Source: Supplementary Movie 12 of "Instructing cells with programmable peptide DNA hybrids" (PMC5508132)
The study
The authors attach peptides to alginate-coated glass through DNA tethers. Adding a matching soluble DNA strand removes a peptide; adding fresh peptide-DNA puts it back. They test how cells respond to signals that are switched over time.

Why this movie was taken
It belongs to the experiments with two independently switchable signals on one surface: IKVAV, a peptide from laminin-1, and a peptide that mimics the growth factor FGF-2. The cells are neural stem cells from newborn mouse (CD1) spinal cord, grown as neurospheres (cell clusters) without soluble growth factors. Single panel, phase contrast, no fluorescent marker, 40× lens. Printed labels give the state of each signal: the first frame reads "FGF-2, IKVAV OFF", the last "FGF-2 OFF, IKVAV ON (2)". The printed clock (apparently h:min) runs from 24:00 to 131:48; the caption gives one image every 6 min for about 108 h. Many file frames are repeats. Scale bar 30 µm. Movie 13 has the same caption.

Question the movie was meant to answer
Does the arrangement of the cells in and around the neurospheres change when each signal is removed or restored, and if so how and when?

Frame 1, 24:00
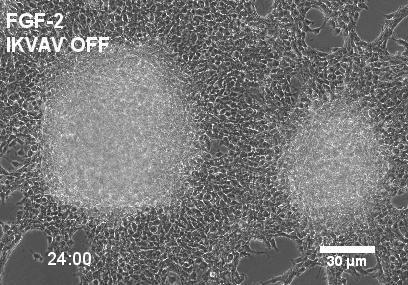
These are neural stem cells from newborn mouse spinal cord, living both as three-dimensional neurospheres and as a sheet on the surrounding substrate. Their arrangement depends on a balance between cell–cell adhesion, which rounds cells into clusters, and grip on the substrate, which lets them spread and migrate. In other work, IKVAV, a laminin-1 sequence, supports adhesion, migration and neurite growth, probably through β1 integrins (PMC5829305), while FGF-2 acts through FGF receptors to sustain proliferation and the progenitor state. Here both are DNA-tethered peptides, so a displacing strand can remove either signal and fresh peptide-DNA can restore it, testing whether the cells reorganise reversibly.

At 24:00 the cells are mostly spread. Two neurospheres remain as thick, light-scattering mounds whose margins grade into a dense, nearly continuous sheet of small cells. By the scale bar they are roughly 80 and 55 µm across, but the same bar makes single cell bodies only about 4 µm wide, so it probably understates true size and lengths are best read as relative. These cells probably migrated out, with some proliferation, during the preceding day, though one frame cannot show that. Bare substrate persists in smooth-edged gaps bridged by cell strands, which suggests that the cells hold on to one another under tension. In a companion culture from this study, the bare word "FGF-2" labels a surface that presents FGF-2, so the label here most likely means FGF-2 present and only IKVAV OFF; such a recent switch may not yet have changed the arrangement.

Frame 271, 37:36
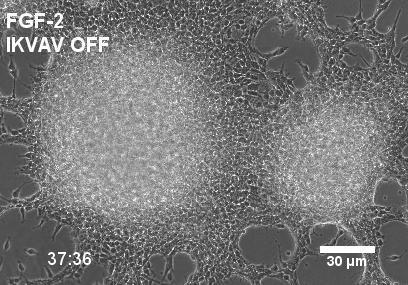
The sheet is drawing in toward the neurospheres, as if cell–cell cohesion and contractility now outweigh grip on the substrate. Small gaps open and close within the sheet during the first hours, including one between the spheres that has reclosed by about 31 h. From then on, gaps at the periphery persist and enlarge, roughly doubling the bare substrate between 30:00 and 37:36, most clearly along the outer flank of the larger neurosphere, where continuous sheet has given way to bare substrate. Meanwhile the thick, multilayered zones of both spheres broaden toward each other, narrowing the thin sheet between them.

This slow change over many hours fits loss of integrin-supported adhesion now that IKVAV has been removed, with cells probably piling back onto the clusters. Proliferation could also thicken the mounds, but would not by itself clear the substrate. Attachment is not lost everywhere: strands still anchor the sheet, and spindle-shaped cells and pointed processes occupy the gaps, perhaps using matrix the cells deposited themselves. This field has no always-ON control, but in a companion culture from this study kept on IKVAV from 30 to 48 h, a similar sheet closes its gaps instead of opening them, which supports the link to the switch.

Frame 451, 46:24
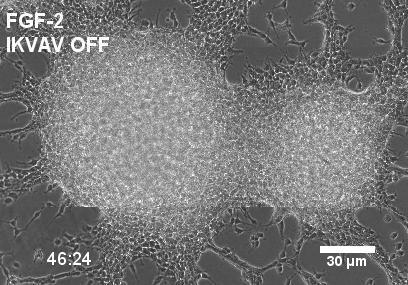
The two neurospheres are beginning to merge, drawing toward each other while cells pile up in the bridge between them and the surrounding sheet keeps retracting. Gaps flanking the bridge widen from about 39 to 42 h; by 46:24 the upper one has cut in to the larger sphere's shoulder, leaving a waist. Over the same hours the bridge loses its thin mosaic of resolvable cells and becomes hazy and multilayered. The centres of the two spheres approach by about 12 µm since 37:36, each moving about 6 µm, although the outer ends of the pair draw in much less. Bodily approach and thickening of shared tissue therefore both contribute.

Cohesive cells, probably held by cadherins and pulling through actomyosin, would minimise exposed surface in this way when substrate grip is weak. Proliferation may add bulk, but would not explain the cleared substrate. Remaining sheet is drawn into strands, and spindle-shaped and rounded cells stay behind in the gaps, so detachment is incomplete. The straight margins along the lower flanks are an image-alignment artefact, not a tissue edge. The label is unchanged, so this continues the earlier response.

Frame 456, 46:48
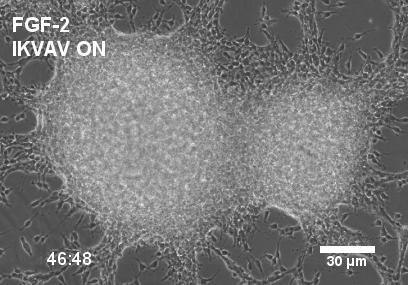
IKVAV has just been restored on a surface that most likely presented FGF-2 throughout, so the change of label concerns IKVAV alone. What this frame shows is still mainly the outcome of the OFF period. Little moves up to 46:36. At 46:48 the gaps above and below the larger neurosphere reach its flank, while the notch at its shoulder is filled by loose, individually visible cells. More spindle-shaped cells lie scattered in the gaps.

The surrounding cells have changed places as much in these 12 clock minutes as they otherwise do in hours. Two companion cultures from this study jump at their own switches too, so an unrecorded pause or disturbance during the peptide exchange is the likeliest cause, with refocusing adding to the contrast change. Contractile recoil of a weakly held sheet could also clear substrate quickly, but would not readily replace the cells in the gaps. This is therefore best treated as a new baseline, not a response to IKVAV. If restored ligand re-engages integrins, cells should spread and migrate outward over the coming hours.

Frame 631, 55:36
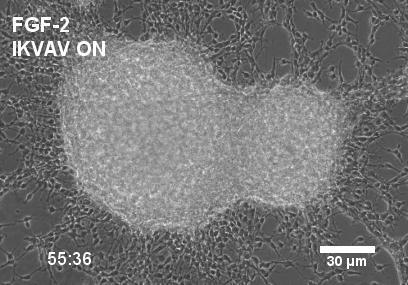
The cells are recolonising the substrate while the joined neurospheres compact, so restoring the signal is not simply reversing the OFF response. Beneath the larger sphere, a fringe of radially oriented cells is evident by about 49:36. By 52:36–54:00 individually visible cells pack the lower flank and the outer side, where bare gaps had reached the sphere, and by 55:36 the bare area has roughly halved. Farther out, branched and spindle-shaped cells link into an open network, and some gaps persist.

This fits the predicted spreading, probably through renewed integrin grip on IKVAV. FGF receptor signalling could support motility or proliferation, but FGF-2 was most likely present before the switch as well, so it does not explain the change. Over the same hours the thick mass shortens from roughly 175 to 155 µm, its margin becomes sharp, and the loose cells at the upper waist thin out. Cohesion and actomyosin tension probably still round the core, and emigration may deplete it. Without single-cell tracks, outward migration cannot be separated from division or arrival from outside the field.

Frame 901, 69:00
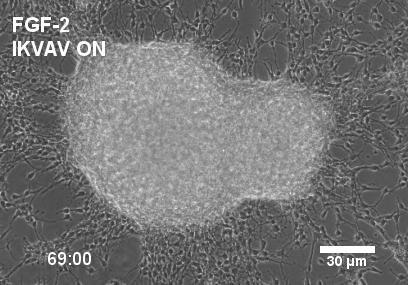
The two neurospheres keep fusing slowly into one compact body, while the cells around them remodel their network instead of rebuilding a continuous sheet. The thick mass shortens from about 155 to 145 µm, mostly by drawing in at its two ends. Its waist becomes slightly shallower, and the seam between the spheres, still faintly visible at 60:00, is hard to find by 69:00. Cohesion and actomyosin tension probably drive this rounding, although cells leaving the ends could also shorten the mass.

Outside, cells fill in much of the open network above and beyond the smaller sphere. The packed fringe around the larger sphere instead breaks into strands, with gaps at its outer flank and below it, though a dense patch persists beneath. Recolonisation is therefore not uniformly outward, even with the signal on. Many peripheral cells are slender, with long processes, which fits IKVAV-supported adhesion and process extension; whether any are differentiating cannot be judged without markers.

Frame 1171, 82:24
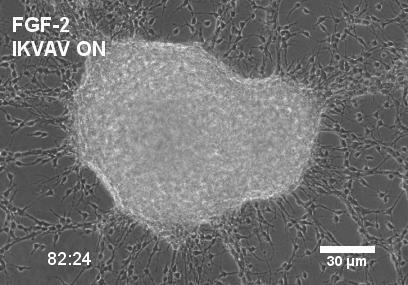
The fused neurosphere is still compacting while the cells around it thin out into radial strands, so the partial recolonisation seen earlier is not building toward a sheet even with the signal labelled ON. The thick mass shortens from about 145 to 135 µm, and its lower waist fills into a nearly straight margin, while the upper notch persists.

The margin also becomes angular. Between strand attachments it is taut and straight or slightly concave, as at the lower outer flank, where the substrate has cleared. By 82:24 the mass extends into a point below, where strands attach. This suggests that core contractility is pulling against anchored cells, probably through cadherins, actomyosin and integrins.

The dense patch beneath persists until about 75:48, then opens into aligned, slender cells and processes by 80:12–82:24. Tension, outward migration or IKVAV-supported process extension could align them. Whether the missing cells joined the mass, dispersed or died cannot be resolved without tracking. This weakens a simple link between IKVAV and net spreading.

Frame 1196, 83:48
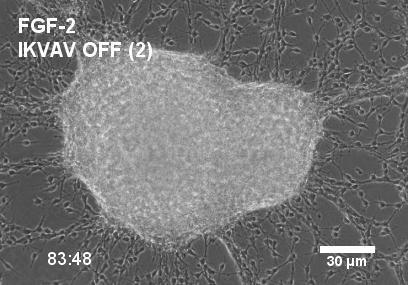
Until 83:36, with the signal still labelled ON, the fused neurosphere changes little except at its lower end. There the point that was pulled toward the attached strands becomes blunt by about 83:24. Cells filling in on either side or anchored cells letting go could each round it this way, and no single attachment can be seen to release.

The second OFF state appears at 83:48, when the mass is suddenly about 5% longer and covers about 8% more area. The field was repositioned, so which end reached outward cannot be told. The upper notch is shallower, and many surrounding cells occupy new positions, as much as they otherwise reach over an hour or two. As at the earlier switch, so much change in 12 clock minutes more likely reflects an unrecorded pause or disturbance during the exchange, with some refocusing. The broadening is also opposite to the retraction expected from weaker integrin grip, so it should not be read as a response to signal loss. Radial strands and process-bearing cells remain attached, so there is no immediate general detachment. This frame is the new baseline; retraction over the coming hours would support the first OFF result.

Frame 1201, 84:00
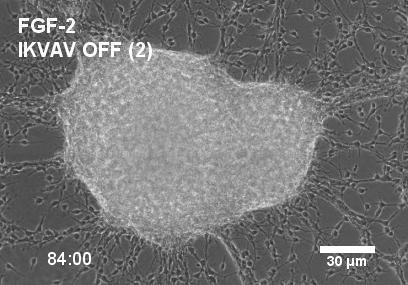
The fused neurosphere has not begun to retract in the first 12 clock minutes of the second OFF state: its length stays the same, and its upper notch and lower attachments persist. Its anchorage barely changes either. On the outer flank, the strands that already met the mass remain, and a lone cell with fine processes still sits in the gap between them. The most that can be said is that a few short processes draw back from the gap beside the margin, which bows inward slightly. Below the outer flank, scattered cells shift only a little and keep their processes.

These cells move no more in this step than in ordinary steps before and after it. That fits a process limited by slow events, such as displacement of the peptide, turnover of integrin adhesions and gradual remodelling of strands, but 12 minutes is too short to tell a delayed response from none. Slightly bowed free edges fit cohesive cells under actomyosin tension held at a few anchors, and similar tension was visible while the signal was ON. Whether the gaps widen over the coming hours will be more telling.

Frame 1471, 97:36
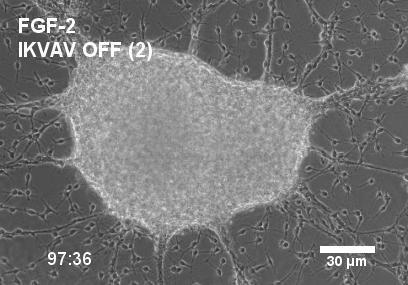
The cells around the neurosphere are gathering into a few taut cables during the second OFF period, resembling the first OFF retraction. Along the upper margin, many fine radial strands are replaced by a few thick ones. The mass shortens from about 140 to 135 µm, and its margin bows inward between anchors. At the lower end the fringe thins steadily: small openings appear around 88 h, and by about 93:24–94:00 the tissue between two gathering cables has drawn back into a smooth arch. The arch persists and sharpens to 97:36 as both cables narrow, although individual cells stay scattered on the substrate inside it.

Such arches fit actomyosin tension in a cohesive tissue held at few adhesions, as expected if integrin grip on IKVAV has weakened. Compaction alone is weak evidence, because the mass shortened similarly while ON; the loss of fine strands is more telling, and the bare area nearly doubles over the same hours. Detachment is still incomplete: scattered cells keep short processes, and some now occupy the formerly clear gap at the outer flank, perhaps holding residual or self-deposited matrix.

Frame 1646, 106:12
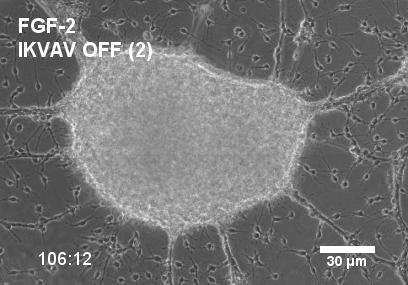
The neurosphere is losing its weaker anchors and rounding between the survivors, a more specific sign of failing substrate grip than compaction. Its length stays near 135 µm, but the margin becomes smoother and more convex, and the deep lower arch flattens as the cable bases narrow.

On the upper inner side, one cable splays by about 102:00, thins, and by 106:12 has lost its visible link to the mass, leaving a clump with a blurred tail. The inner-flank strand fades after 103:24 to a faint thread while its cells cluster farther out. Along the lower inner flank, the loose fringe gathers into one cable. Blurred strands have probably lifted off the substrate.

Actomyosin tension would overload the remaining adhesions as IKVAV–integrin bonds disappear, so strands fail or bundle while cohesion rounds the core. Yet many scattered cells keep their processes, perhaps on self-deposited matrix. Gradual strand maturation during 80 hours of culture could also contribute.

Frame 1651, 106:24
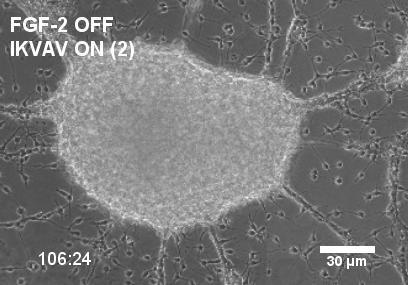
The neurosphere enters its first state explicitly labelled FGF-2 OFF with IKVAV ON, but this frame mostly shows the outcome of the preceding OFF period. The mass stays near 135 µm long, and its main cables persist. The explicit "FGF-2 OFF" agrees with FGF-2 having been present until now, so that the previous OFF phases removed only IKVAV. Two signals therefore change together here, and within this movie later effects cannot be assigned to IKVAV alone.

Around the core, small cells occupy new positions. Several appear in the upper outer gap, and the two outer-flank strands are more loosely packed, with processes crossing between them. The periphery changes about as much as in an hour of the preceding period, so, as at earlier switches, an unrecorded interval or disturbance during exchange is likelier than 12 minutes of migration. A thin strand again joins the upper inner clump to the mass, and a fine thread spans the inner flank. These anchors may have re-formed, or been out of focus at 106:12, which weakens my reading of that clump as detached.

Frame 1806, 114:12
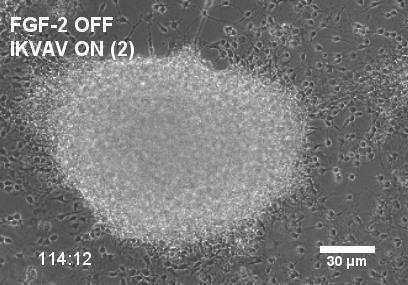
The neurosphere is switching from contracting against its cables to spreading cells over the substrate almost all around. The cables give way first: within about one to two hours those at the lower end and the lower inner flank loosen into chains of separate cells, and most have dissolved by 109:48, while the margin of the mass stays taut for about three hours. Loose cells crowd the lower inner flank by 110:24, and the outer cable splays by 111:36. By 114:12 a granular, ragged fringe replaces most of the smooth edge, except along parts of the upper and lower outer margins, and the bare area has fallen by more than half since 110 h.

The order, from cables to core, and the progressive spread point to a cell response rather than exchange disturbance. Renewed IKVAV–integrin grip probably gives cells traction to leave the cables and then the core, relieving tension. Spreading is broader than in the first ON period. FGF-2 removal is probably not needed for this, because in a companion culture from this study with IKVAV as the only switched signal, the second restoration also dissolves strands and then spreads a ragged core within ten hours, after a first restoration that left the core compact. Many dispersed cells look rounder with shorter processes, so partial dissociation or stress is possible. The core remains large, so this is not wholesale disintegration.

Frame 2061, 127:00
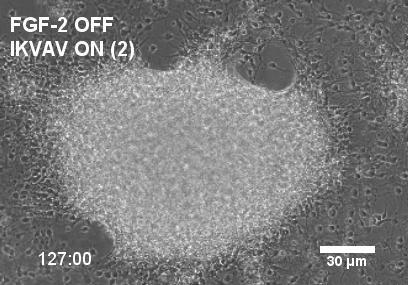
The neurosphere keeps spreading, but its cells now also pull open smooth bays, so renewed grip has not abolished tension. The thick mass widens from about 140 to 150 µm, with a dense fringe of small cells advancing ahead of it. On the flank facing the most open substrate, this fringe fills the concave margin mostly by about 120:36, then advances more slowly.

This fits IKVAV–integrin traction drawing cells out of the mass and flattening it; proliferation could add bulk. The last thin cables along the upper margin disappear early and a small notch there closes by 118:24, but a broader bay persists. A second opens beside it around 121:48, amid loosely spread cells, and becomes a smooth, rounded clearing about 30 by 25 µm, still holding a few process-bearing cells. Another forms along the lower flank after about 124:48. These curved, smooth edges suggest cohesive tissue recoiling where adhesion fails locally, so my earlier idea of general tension relief was too broad. Cell loss or FGF-2 withdrawal could contribute.

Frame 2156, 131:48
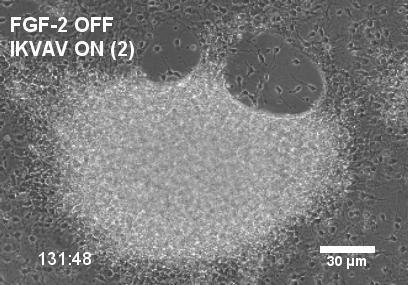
The neurosphere is spreading and dewetting at once: cells advance over part of the perimeter while cohesive tissue recoils from two clearings along its upper margin. The advance is one-sided. The end derived from the smaller sphere pushes out by roughly 9 µm and the lower margin by about 5 µm, while the opposite, outer flank stays almost in place. The fringe refills the lower bay by about 130:12. The upper bays instead enlarge steadily. The larger reaches about 55 by 45 µm, and the tissue neck between them thins to about 15 µm. Cells within the core shift away from the clearings by about 5 µm, so the recoil seems to carry the body with it.

Individual cells in the larger bay increase from a few to about a dozen, many with processes. They may be left behind by the retreating edge or have migrated in. Their attachment shows that the cleared substrate still supports adhesion, so my earlier emphasis on local adhesion failure was too strong; actomyosin tension along a cohesive rim is a likelier driver.

Overall, OFF periods favoured retraction and cables, and this final state broad but uneven spreading. FGF-2 is also labelled OFF here, but a companion culture in which only IKVAV is switched spreads in much the same way, so restored IKVAV can probably account for the spreading itself.

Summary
These neural stem cells sit between two states: cohesion and actomyosin tension gather them into clusters, while substrate grip, probably β1 integrins on IKVAV, lets them spread. At 24:00 two neurospheres are joined by a nearly continuous sheet. With IKVAV OFF, and FGF-2 most likely present, the sheet retracts, the substrate clears, and the spheres draw together and join by 46:24. After restoration at 46:48, individual cells repopulate the margins by about 52–55 h. No sheet reforms, though: the joined mass keeps compacting, from about 175 to 135 µm, and the surrounding cells become a radial network by 82:24. The second OFF period (83:48–106:12) gathers fine strands into a few taut cables, and weaker anchors fade. From 106:24, labelled FGF-2 OFF, IKVAV ON, the cables loosen within one to two hours, the core's margin gives way after about three, and a dense fringe spreads over most of the perimeter by 114:12. Spreading continues to 131:48, finally on one side more than the other, while smooth clearings open in the upper margin. Regrouping is therefore partly reversible, but fusion is not undone.

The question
Partly answered. The arrangement changes over hours after switches: the sheet retracts and the spheres join in the first OFF period (24:00–46:24), strands become cables in the second (83:48–106:12), and cells spread after the last switch (106:24–114:12, continuing to 131:48). The first restoration gives only patchy repopulation (55:36), while the core compacts. IKVAV-dependent grip explains most of this. The field has no unswitched control, but in a companion culture kept on IKVAV the sheet closes its gaps, and two other switched cultures follow a similar course. Jumps at 46:48, 83:48 and 106:24 match roughly one to four hours of ordinary cell movement and recur at the switches in those two cultures, so they suggest missing time or disturbance during exchange. FGF-2 cannot be isolated here: by the study's labelling it was most likely present until 106:24, and its removal coincides with IKVAV restoration. The movie never shows FGF-2 changing alone.

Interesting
1. Spreading is stronger after the last switch than after the first (55:36 versus 131:48). A companion culture with IKVAV as its only switched signal shows the same contrast, so FGF-2 loss is probably not required; cell history, culture age, density, peptide dose or handling could explain it. High confidence in the difference, moderate that FGF-2 loss is not needed, low in the cause. Test: give sister cultures of different ages a single OFF–ON cycle, measure tethered peptide, and stain cadherins, nestin and differentiation markers.

2. Rounded clearings grow in the spreading tissue while cells remain attached inside them (127:00–131:48). This resembles dewetting driven by rim tension, rather than loss of adhesive substrate. A second culture given the same two-signal sequence also develops smooth clearings, whereas none is obvious in the IKVAV-only culture, so a contribution of FGF-2 withdrawal is possible but rests on very few fields. Moderate confidence. Test: image myosin and F-actin live, cut the rim by laser, apply a low dose of blebbistatin, and restore IKVAV with and without FGF-2.

3. Scattered cells keep their processes through IKVAV OFF (106:12). They may hold self-deposited laminin or fibronectin, peptide left by incomplete displacement, or the alginate coating. In the IKVAV-only culture few cells remain out on the substrate in the first OFF period but many do in the second, which fits gradual matrix deposition or cell maturation. High confidence in persistence, low in the cause. Test: label the peptide-DNA to measure removal, stain matrix, and block integrins during OFF.

